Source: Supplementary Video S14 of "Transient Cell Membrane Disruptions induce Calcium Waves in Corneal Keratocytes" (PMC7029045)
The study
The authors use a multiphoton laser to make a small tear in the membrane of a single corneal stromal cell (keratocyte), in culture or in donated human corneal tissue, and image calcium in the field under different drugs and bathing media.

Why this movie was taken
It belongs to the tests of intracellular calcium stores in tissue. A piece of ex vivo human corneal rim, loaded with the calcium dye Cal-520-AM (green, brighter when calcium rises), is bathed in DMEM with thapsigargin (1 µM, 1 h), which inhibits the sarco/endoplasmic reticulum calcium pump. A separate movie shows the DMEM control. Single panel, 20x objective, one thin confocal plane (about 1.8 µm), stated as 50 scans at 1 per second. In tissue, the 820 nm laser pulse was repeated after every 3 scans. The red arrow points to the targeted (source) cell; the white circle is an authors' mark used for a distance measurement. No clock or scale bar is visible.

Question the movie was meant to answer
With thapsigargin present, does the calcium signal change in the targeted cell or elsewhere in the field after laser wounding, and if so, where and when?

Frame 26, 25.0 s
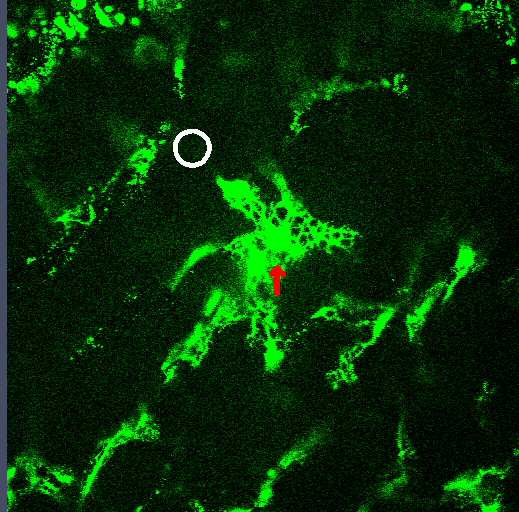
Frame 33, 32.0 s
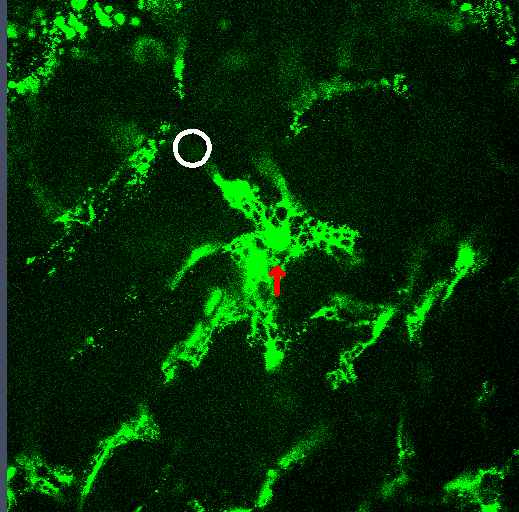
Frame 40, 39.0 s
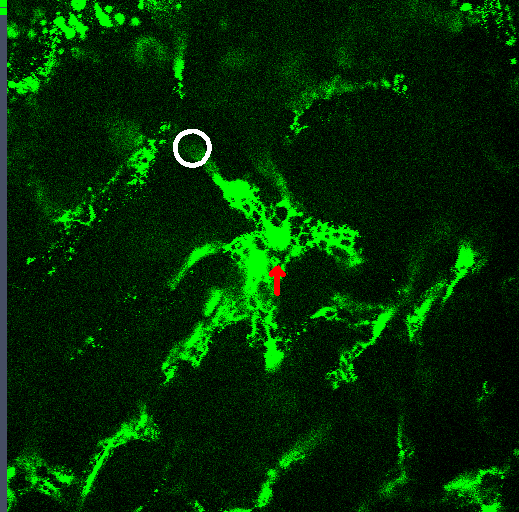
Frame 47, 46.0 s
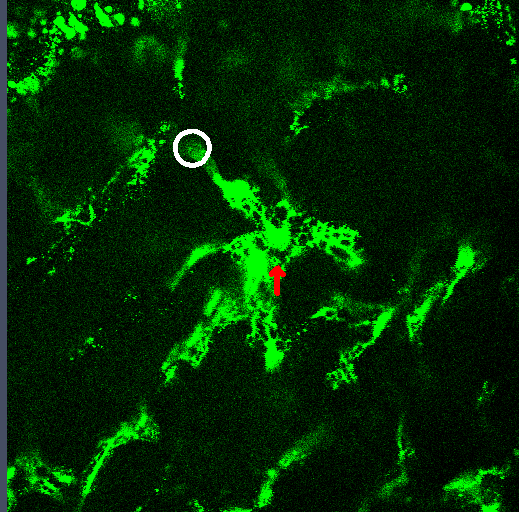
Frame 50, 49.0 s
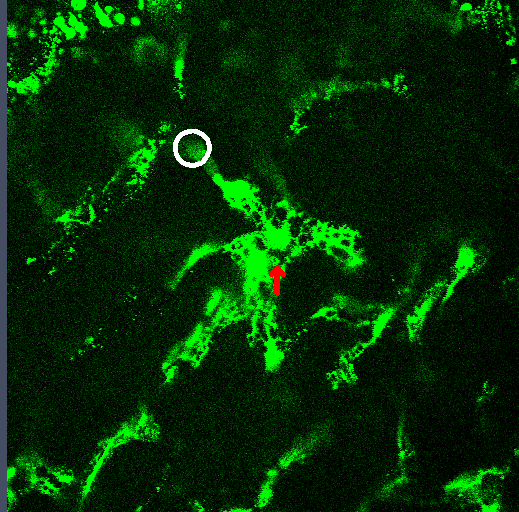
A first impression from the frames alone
The patch counted as the farthest response may be the source cell's own process or a slowly filled partner. Seen: the lobe tip brightens at 28 s, the neck by 31 s, and the patch begins at about 34 s and reaches about three times rest by 46 s, while the neck stays level. The keratocyte just beyond hardly changes. Inference: a process filled by diffusion needs no cell-to-cell signal. A partner cell filled through gap junctions is also possible, and a dim neck feeding a growing patch would suit a narrow bottleneck into a larger space. The identity decides whether this movie shows any intercellular spread at all and affects the authors' distance measure.

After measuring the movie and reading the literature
Is the farthest responder really another cell?
The spot the authors circled as the farthest responding neighbour lights up in order along a thin neck leading out of the wounded cell, and a drawn ring hides where neck and spot meet, so this movie cannot tell a second cell from an arm of the wounded one.

The decisive test cannot be run: nothing in this movie marks membranes, and the authors' ring is painted over the place where neck and patch meet. My own connectivity test did not rescue this. With the ring removed, no setting links patch to source; with it bridged, only raw brightness does so in S14, and then bystander cells are joined too. I therefore withdraw contiguity as evidence for one cell.

What is seen, in one event, is clear. A human corneal keratocyte under thapsigargin is wounded repeatedly. Signal reaches the lobe edge at 22-27 s, the neck at 27-30 s, the near side of the circled patch at 31-33 s and its far side at 40-45 s. The patch core climbs from 36 to 155, while the unclipped neck triples and then stays level from 37 s. The keratocyte beyond does not respond. Drift is negligible. Faint dye lies along the neck and in the patch before the response.

An ordered approach through a neck favours travel inside cytoplasm, by inference. It does not say whose cytoplasm. A process of the source cell is slightly favoured, because the neck has no visible break and other arms of the cluster fill outward similarly. A coupled partner is nearly as likely, because the patch rises relatively more than the neck and keeps growing later. The first reader offered both; the caution is sound, the choice is untested.

In 4 of 5 other rim movies the circled response is detached from the source, so the doubt is not general. In S28 it lies next to the source response, but linkage there also depends on bridging the ring.

One correction: the patch fills in steps, +94 across laser intervals against +14 and +9 in the others. Within 150 px of the target the laser interval carries the largest step in 12 of 12 groups of rises and falls across six rim movies; beyond 150 px in 8 of 12. Missing time at each exposure is the likelier cause, but one S14 process falls without locking, and pulse-driven entry is not excluded. Speeds from the nominal clock should be treated with care.

Fig 5a shows this patch and calls it a neighbour. The authors concede no z imaging and unclear connections. Contact-dependent wound waves are known. What remains new is a caution about one distance measurement.

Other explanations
(1) Partner cell filled through gap junctions, about 36%. For: larger relative rise and later growth in a wider compartment; keratocytes in intact cornea are stated to be coupled and Cx43 is shown at cultured-cell contacts. Against: no visible boundary, but the ring would hide it. (2) Released ATP acting on a separate cell, about 8%: against it, ordered route and silent adjacent keratocyte; cell-specific sensitivity not excluded. (3) Process coming into focus, about 10%: single 1.8 um plane; no field shift, local movement untested. (4) Noise, drift or display scaling: excluded. Separate question, cause of the steps: unrecorded time at each laser exposure (about 60%) or each pulse directly driving calcium (about 30%). For missing time: within 150 px the laser interval carries the largest step in 12 of 12 groups (rises and falls in six movies), and a remote S12 cell rises +51/-3/+8 (p=0.01) and falls -36/+1/-20 (p=0.04). Against: beyond 150 px only 8 of 12 groups agree; the four exceptions (S13 falls, S28 rises, S14 rises and falls) have small net steps; the S14 upper process falls -10/-9/-16 with no locking (p=0.61), though its base does (-122/-12/+7, p=0.0008).

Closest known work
Nearest: PMC7029045 (source, opened): same patch, counted as a neighbour; left as new are the filling order, the unresolved identity and the laser-locked steps. PMC3629559 (opened, passages): laser-wounded Drosophila epidermis, wave crosses a cell then the next, needing innexin 2; cells resolved there, not here. PMC5640625 (opened, passages): astrocyte waves use gap junctions near and ATP far; cultured cells. PMC11023258 (opened, passages): same group, corneal epithelium; the passages do not raise this question. PMC7771078 (search opening only, not opened): laser injury of single heart cells.

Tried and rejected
Connectivity as evidence for one cell: withdrawn (the more favourable a check used max response and bridged the ring). A check step ratios shared a frame with pixel selection and so were biased; replaced by a check, which selects on one half of the pixels, measures on the other, and covers two full cycles symmetrically. My earlier estimate of several seconds missing per pulse is withdrawn as a number. Bystander decorrelation as a clock was noise-dominated. S13 circled cell is only partly locked (90 to 119 in a non-laser interval). S12 near rises are only 2.5-fold locked. Diffusion coefficient not fitted, since the clock is uncertain. Single-pulse culture movies, the proper control for the steps, could not be opened (five-movie limit used).

